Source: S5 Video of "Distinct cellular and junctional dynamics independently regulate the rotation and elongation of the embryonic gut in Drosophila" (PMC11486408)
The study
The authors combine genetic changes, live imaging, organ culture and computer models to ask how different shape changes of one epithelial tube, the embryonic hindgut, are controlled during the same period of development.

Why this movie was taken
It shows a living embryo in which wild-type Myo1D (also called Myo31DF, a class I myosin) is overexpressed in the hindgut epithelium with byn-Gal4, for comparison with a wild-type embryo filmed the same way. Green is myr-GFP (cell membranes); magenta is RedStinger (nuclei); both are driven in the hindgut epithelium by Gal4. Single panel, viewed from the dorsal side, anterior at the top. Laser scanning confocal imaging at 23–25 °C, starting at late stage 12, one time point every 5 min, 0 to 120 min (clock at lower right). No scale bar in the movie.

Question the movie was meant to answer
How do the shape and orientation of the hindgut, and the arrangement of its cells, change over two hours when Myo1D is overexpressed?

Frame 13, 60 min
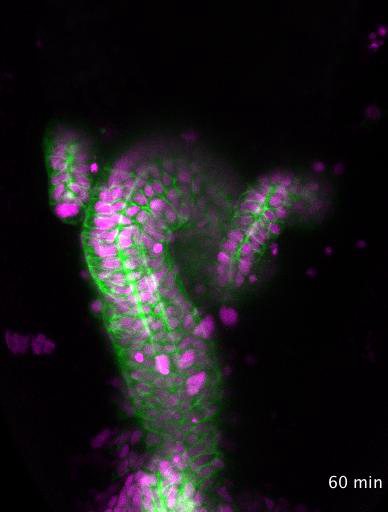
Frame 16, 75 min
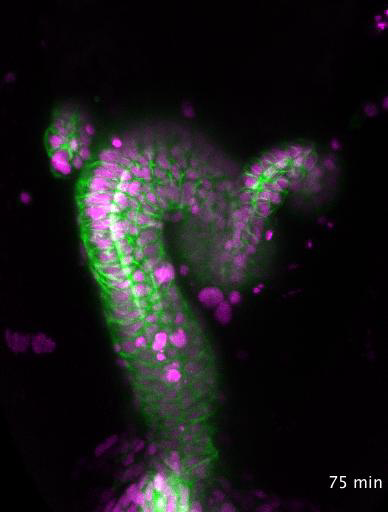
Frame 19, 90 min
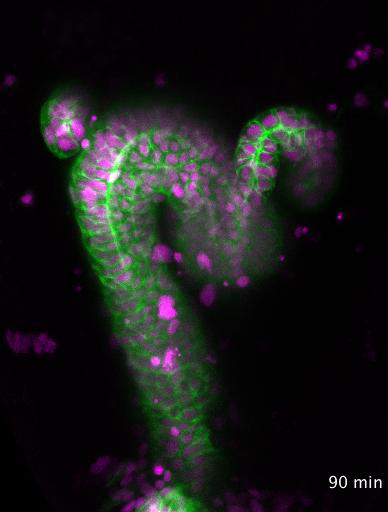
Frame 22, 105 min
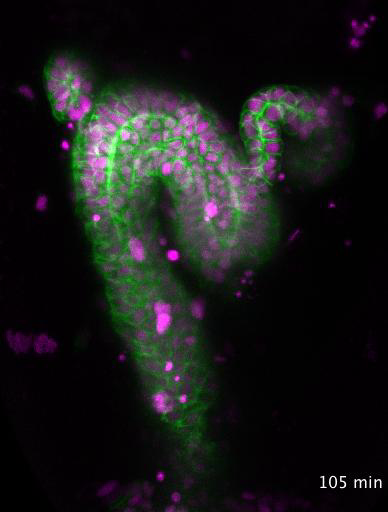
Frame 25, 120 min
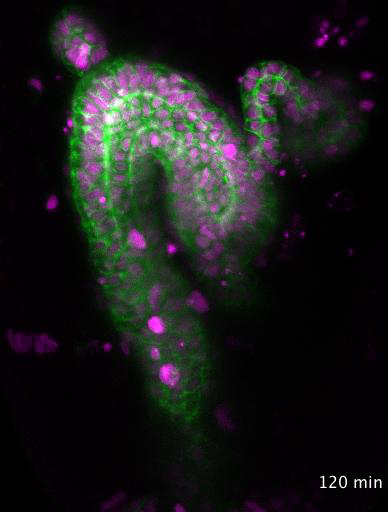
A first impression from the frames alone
The hook lengthens as a hairpin: its far end holds its level while the bend advances. Seen: from about 85-100 to 120 min the inner concavity and outer arch move steadily forward, whereas the posterior limit of the dim right limb stays at nearly the same level along the body axis. The left trunk wall also hardly moves sideways. Known: the hindgut's front end joins the midgut, and the hindgut lengthens by intercalation. Inference: the tube may be restrained at both ends, so later lengthening is paid out at the bend. The late hook would then be partly a buckling or feeding shape on top of the Myo1D-dependent twist, which could explain how elongation reshapes the gut after turning has slowed. A limb tilting gradually into the plane could give a similar picture.

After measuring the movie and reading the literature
Gut hook's far limb moves forward, not fixed
In one fly embryo the far side of the hooked hindgut seems to stay put while the bend advances, but its brighter tissue moves forward too, more slowly than the bend at first and then with it, while fainter tissue showing behind it makes the end look fixed.

The fly hindgut begins as a tube whose front curls toward the belly, then turns so that the curl points right, lengthening as it does so. The first reader saw that, late in this Myo1D movie, the bend moved forward while the back end of the right limb held its level, and proposed a tube held at both ends that pays out its length at the bend.

The decisive tests cannot be run here: there is no depth, no marker of the midgut junction and no cutting experiment.

The impression itself is reproducible. Between 85 and 120 min the outer arch advances 50 px and the concavity 47 px, while the faintest limit of the right limb goes from y 303 to 312. Drift is too small to explain this.

But that faint limit is not one piece of tissue. At 3 of 3 brighter thresholds the limb's end moves forward, by 44-52 px, and a kymograph shows dim tissue filling in behind it from about 105 min. Over the last 15 min, tissue in 6 of 6 bands of the right limb (184 overlapping patches) moves forward 23-30 px, as much as the apex (22 px) and more than the left limb (4-17 px).

Some measurements go the other way. Before about 100 min the bright end advanced only about half as far as the arch (11 versus 21 px in frames 18-21), so the limb did lengthen in projection. Lower-limb tracks in frames 18-22 disagree between channels, some red ones being slow or backward, and the most distal tissue looks slow even later (about 8 px, but 23 px at y 260 in green). The claim is thus firm only for the brighter limb late in one Myo1D embryo.

Wild type, the one other testable movie of five opened, looks alike: the limb moves forward in 8 of 8 bands, and the faint limit holds for about 35 min, then moves forward. The pattern is not specific to Myo1D in these two embryos.

The paper states that this embryo kept rotating until at least 120 min, which removes the premise that turning had ended. That rotation tilts the limb into view is inference. The E-cad mutant lengthens without a sideways hook, and cultured fragments still hook, though neither tests a tether cleanly.

What survives is modest: the dim distal segment may be held back and stretched. Published measurements stop at 60 min, and curved length could not be measured in 3D. A both-ends-tethered, kinked tube is already shown in fly renal tubules.

Verdict: the level faint limit is seen, but it is a composite edge; the fixed-end, bend-feeding interpretation is not supported.

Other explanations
1. Strong form, held at both ends with all later lengthening paid out at the bend: about 0.08. For: level faint limit in 2 of 2 movies for part of the time; bright end lags the arch before 100 min. Against: in the last 15 min limb tissue advances 24-30 px with the apex at about 22 px; hook forms in cultured posterior fragments (whether the cut frees the junction is not stated); E-cad mutant lengthens without a sideways hook, though that mutant also lacks the twist.
2. Soft tether: the distal junction lags and the dim segment stretches: about 0.22. For: speed falls distally in wild type (-28 at y 140 to -18 at y 220, frames 21-25) and in Myo1D (-24 to about -8, strong in red, not green); wild-type faint limit level for 35 min. Against: wild-type limit then moves forward 20 px; a limb sloping deeper gives the same projected gradient.
3. Bleaching, drift or display change alone: <0.05. Small drift, low saturation, no repeated frames.

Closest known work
PMC11486408 (source, opened): same embryo; rotation and elongation reported; far limb not measured.
PMC5997448 (opened in passages): hindgut twisting by cell sliding; 11 of 13 explanted hindguts rotate normally; does not analyse the hook's later lengthening.
PMC3898071 (opened in passages), nearest to the mechanism: fly renal tubules tethered at both ends lengthen as a kinked U, tested by ablation and photoconversion; another tube.
PMC3983514 (not opened, abstract): heart looping from compressive loads; different organ.
Left as new: only the unmeasured observation that the dim distal hindgut segment may lag the limb; untested.

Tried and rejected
- One low threshold for the limb's end: gives the level limit but mixes two edges.
- Kymographs in three strips: separate bright edge from dim fill.
- Do cells flow through the bend? Arch tissue moves left (-14 to -32 px, frames 20-25) as well as forward, but dorsal sliding, rotation and flow along the tube cannot be told apart in 2D; not claimed.
- Brightening at a fixed y as evidence of tilt: dropped, because y=180 brightens while y=220-260 dims as the limb moves; peak brightness used instead.
- Par-3 as a low-elongation test: arch y goes back 138->184, then forward to 136; stage and tilt confound it.
- Culture as a free-end test: arch stalls at 64-68 after about frame 19; elongation may simply fade. This neither supports nor excludes tethering.
- Wild-type threshold-45 jumps to 218-222 (frames 23, 25) where dim tissue crosses threshold; not used.

